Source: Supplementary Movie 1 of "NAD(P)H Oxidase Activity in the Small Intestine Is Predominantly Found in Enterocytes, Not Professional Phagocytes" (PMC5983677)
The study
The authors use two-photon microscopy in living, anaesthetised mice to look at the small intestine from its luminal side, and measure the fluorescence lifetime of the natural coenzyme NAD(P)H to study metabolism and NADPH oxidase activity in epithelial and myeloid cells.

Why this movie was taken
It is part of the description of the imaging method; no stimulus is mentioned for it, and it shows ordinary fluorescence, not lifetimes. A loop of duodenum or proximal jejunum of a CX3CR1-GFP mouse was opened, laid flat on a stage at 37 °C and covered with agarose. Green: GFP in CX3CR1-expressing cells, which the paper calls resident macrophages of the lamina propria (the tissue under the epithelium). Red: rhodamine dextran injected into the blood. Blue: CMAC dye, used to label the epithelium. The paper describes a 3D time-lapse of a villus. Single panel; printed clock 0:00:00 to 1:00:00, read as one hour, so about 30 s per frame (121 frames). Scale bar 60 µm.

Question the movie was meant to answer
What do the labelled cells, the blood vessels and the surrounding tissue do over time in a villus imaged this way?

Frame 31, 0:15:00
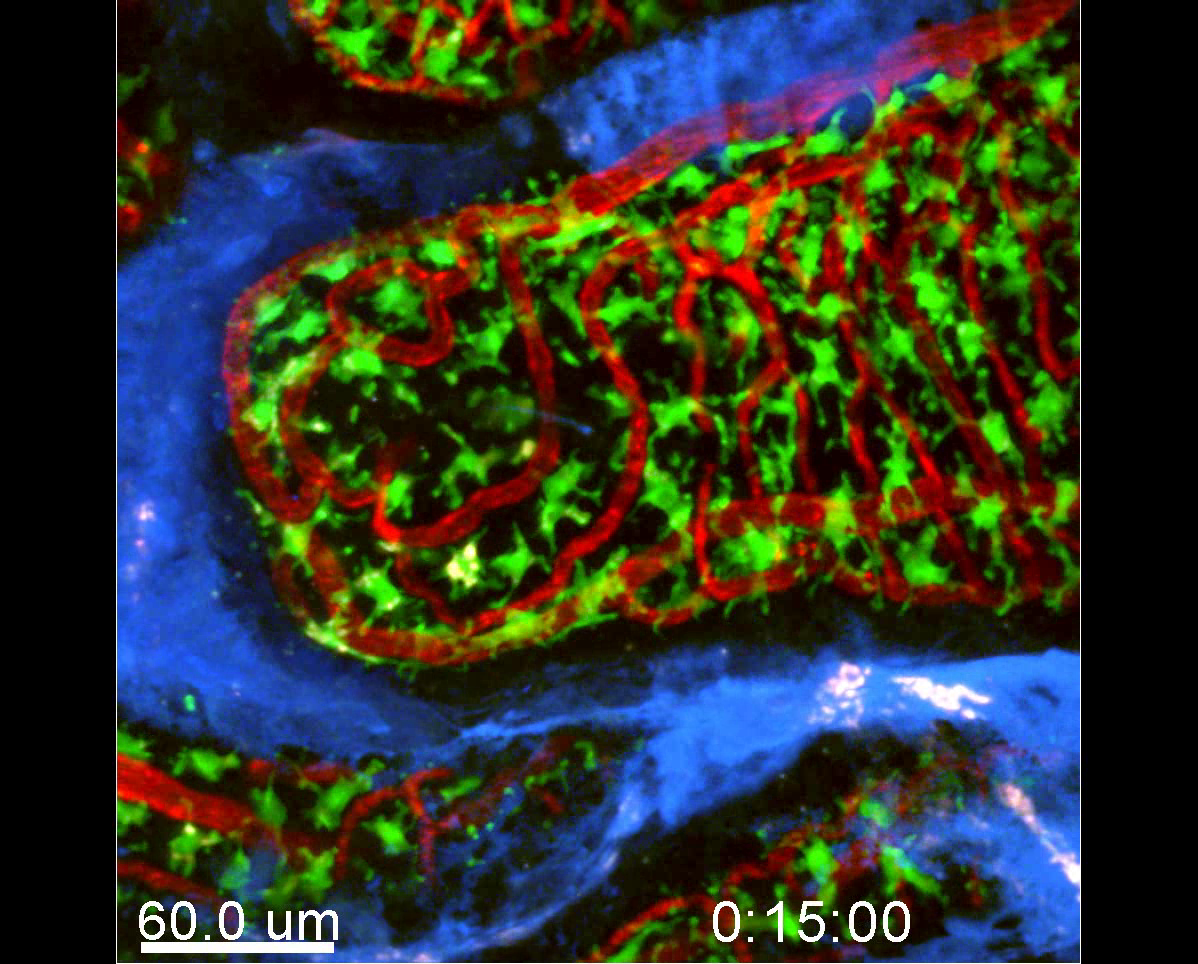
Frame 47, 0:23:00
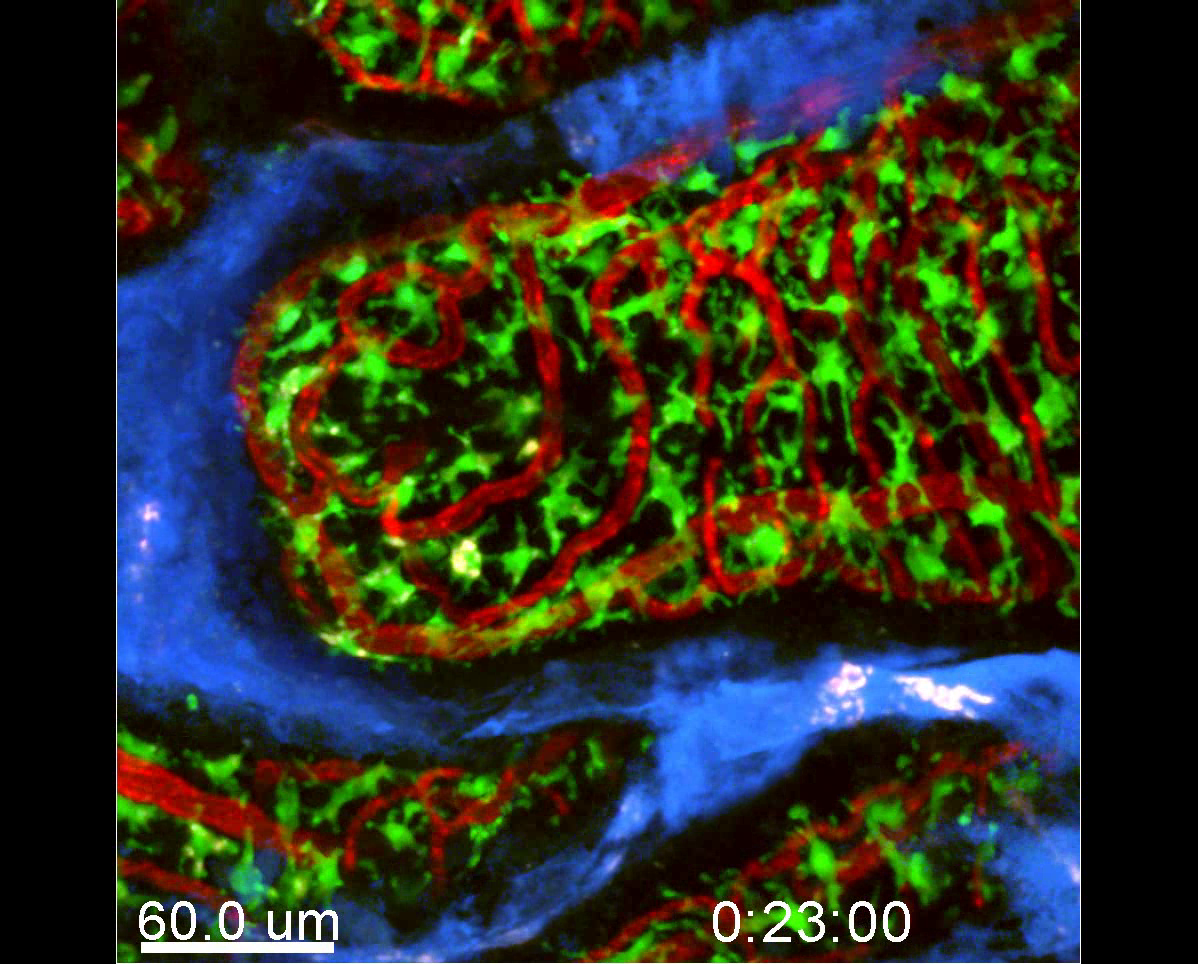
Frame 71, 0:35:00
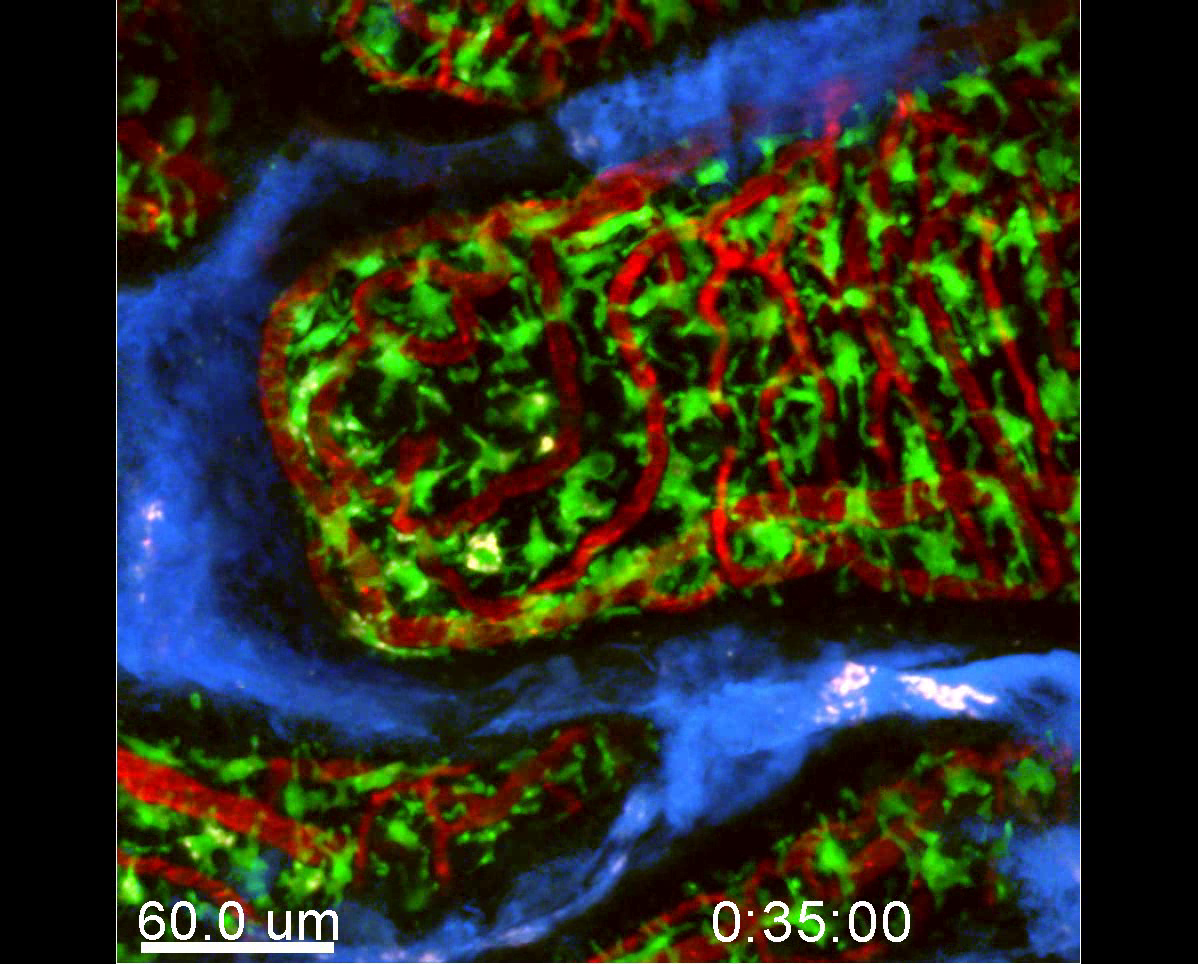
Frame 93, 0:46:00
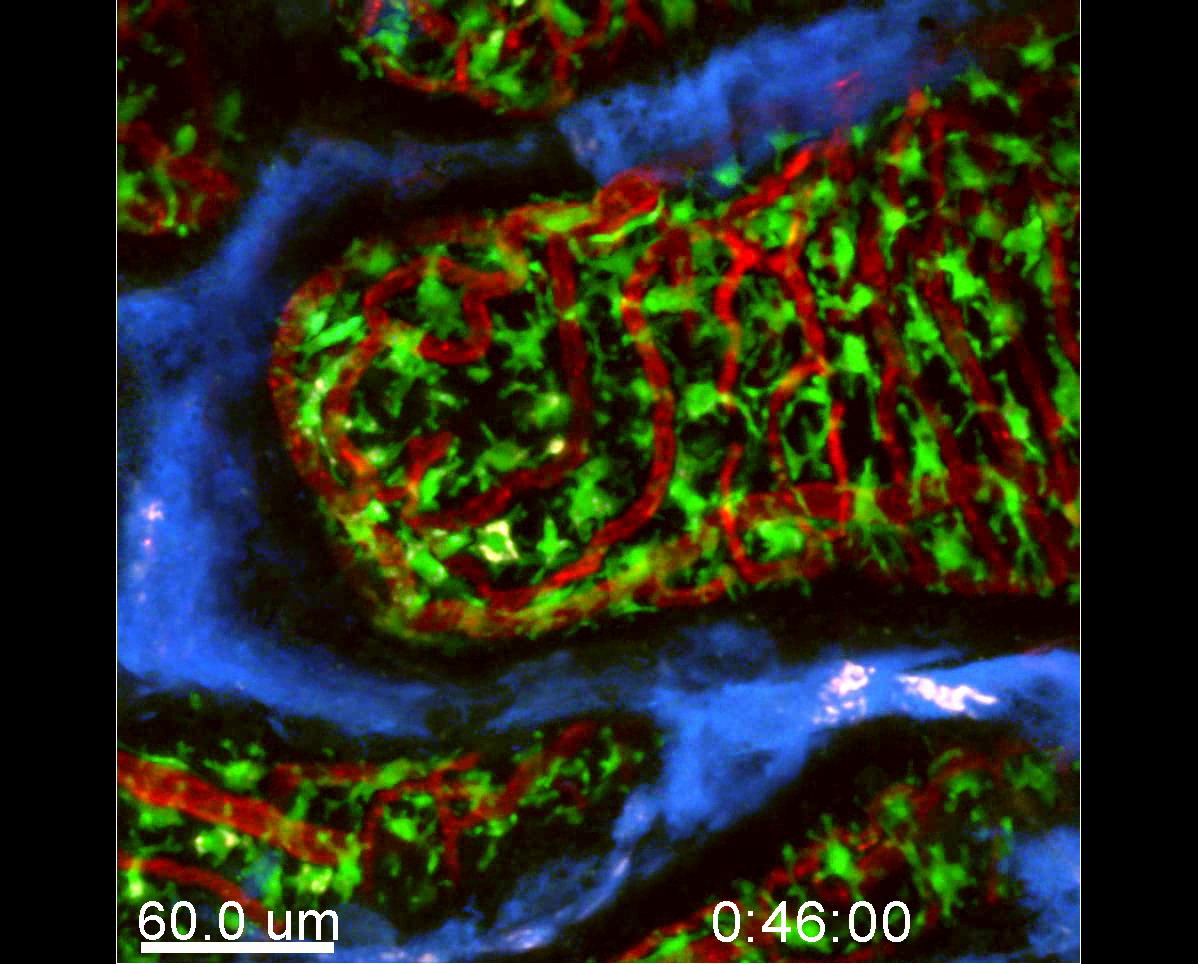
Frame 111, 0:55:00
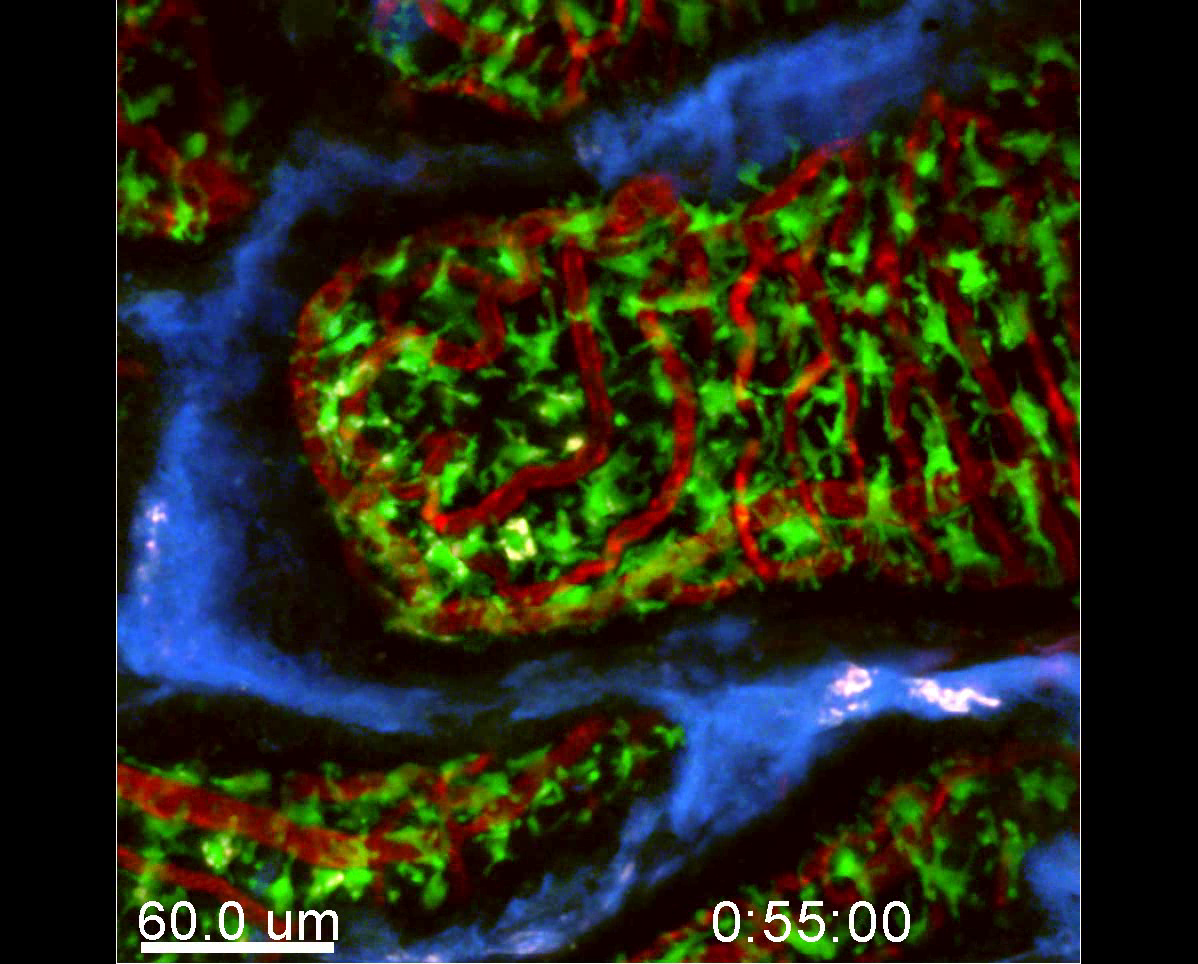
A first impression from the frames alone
A repeated cup or ring may be a macrophage wrapping an unlabelled cell or taking up fluid. A GFP-bearing lobe forms a cup around 30:30, a ring at 31:30 and another ring at 35:00 that shrinks and disappears within about a minute, while the cell body remains. Rounded solid lobes are seen on the same cell in later close-ups (for example frames 83 and 114), so this edge is repeatedly active. Established: resident macrophages perform macropinocytosis and phagocytosis. The ring spacing is close to the depth rhythm, so repeated sectioning of one static structure remains possible.

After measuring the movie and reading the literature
A gut macrophage repeatedly forms and closes cups
In a living mouse villus, one stationary macrophage repeatedly ballooned out a hollow lobe at the same edge and drew it in again within about a minute, most likely to swallow tissue fluid, and one neighbouring cell did so once and was left with a small internal bubble.

Untested first: no fluid tracer, membrane marker or inhibitor exists in this movie, so swallowing of fluid is inferred, and a regular rhythm was tested and not found.

What is seen is clear. A macrophage that sits still between two capillaries pushes out a thin, hollow lobe about 5-6 µm across at one edge. Within 30-60 s the lobe contracts to a small bright ring or ball and vanishes. The first reader saw two such episodes, and both are real. Followed through the hour, this one cell shows about ten episodes, seven reaching a bright closure, one of those weak.

The serious worry was depth. The tissue moves with a rhythm of about eight frames, and the reader's two rings are eight frames apart. Over all closures the phase is scattered. Lobe brightness does not follow the rhythm (correlation at most 0.13), while tissue at the stack edge, used as a positive control, does (0.75). While the lobe brightens by more than half, the cell body holds steady. Some measurements cut the other way. Two closure frames, 57 and 84, are also frames in which many other spots brighten; four others checked (51, 64, 72, 101) are not. Brightness alone picks out only four of the seven closures. Local movement may therefore add to some episodes but does not account for the series.

A wrapped cell is unlikely, because a solid cell would not collapse within half a minute, repeatedly. A simple bleb should not have a dark centre. The sequence fits a circular ruffle closing into a macropinocytic cup, as in cultured macrophages, where ruffle closure takes about 60 s. The best support is one event in a second cell. A dim lobe (frame 83) becomes a bright ball (84), and a dark hole about 2.5 µm wide is left there from frame 86 to 99, about 6.5 min; no such hole was seen at the spot in frames 72-85. In the first cell none of the seven closures left a hole that could be followed, so these cups may not all seal.

The source paper says only that these cells extend and retract protrusions; its related stills show no dynamics. Recurrent fluid 'drinking' by sessile resident macrophages is already described in the living peritoneal lining. What is left as new is the place, the villus, and the series of closures at one edge. It rests on two cells in one mouse, and two automatic searches failed to say how common it is.

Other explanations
1. Circular ruffles or plain lamellae that collapse without sealing (about 15%). For: 0 of 7 traceable vacuoles in cell 1. Against: hole left in cell 2, 1 of 1.
2. Static structure sectioned at changing depth, or local motion (about 7%). For: the two reported rings are 8 frames apart; frames 57 and 84 have many brightenings elsewhere. Against: scattered phase, r at most 0.13 versus 0.75 in the control, still body.
3. Wrapping an unlabelled cell or corpse (about 4%). For: ring is lymphocyte-sized. Against: the interior collapses from about 5-6 µm in 30-60 s, again and again; a solid cell would not.
4. Blebbing from surgery or light (about 4%). For: opened gut, an hour of laser. Against: a cytosol-filled bleb should not have a dark centre and bright rim; neighbouring processes stay branched.

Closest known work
Nearest opened: PMC12193801 (passages): intravital peritoneal resident macrophages, sessile, with pinocytic 'drinking', recurring prominent protrusions and almost cyclic expansion and retraction. Same: resident macrophage, living mouse, recurrent fluid sampling. Differs: peritoneal lining; no cup-by-cup sequence in the passages read. Left as new: the site (villus stroma) and a visible series of closures at one edge. Its key precedent, Freeman 2020 (PMC8118712), could not be opened and may already show more.
PMC4310286 (passages): M-CSF-stimulated cultured macrophages, ruffle closure within 60 s then cup closure. Same form and time; in vitro.
PMC8355319 (passages): ruffles sealing into macropinosomes in cultured macrophages, in 3D.
PMC8076022 (passages): commentary on balloon-like protrusions of distal-colon macrophages within the epithelium; different place and form.
PMC7067862 (passages): intravital perivascular CX3CR1 macrophages in villi; no macropinocytosis passage found.
PMC4823870 (abstract opening only): constitutive macropinocytosis in macrophages.

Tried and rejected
The claim of an even 3-4 min interval is withdrawn: the test that used no chosen frames found no periodicity. Two automatic all-cell searches were not specific: 11,289 ring hits and 6,356 brightening events. The second ranked cell 2's frame-84 ball 10th but placed cell 1's lobe events no better than 18th, and its top hits, many at frame 91, look like motion. How many cells behave this way is therefore unknown. The first ring score found gaps between branches. Some fitted rings in a check (frames 14, 29, 38, 42) are false. Red-only registration failed to run.

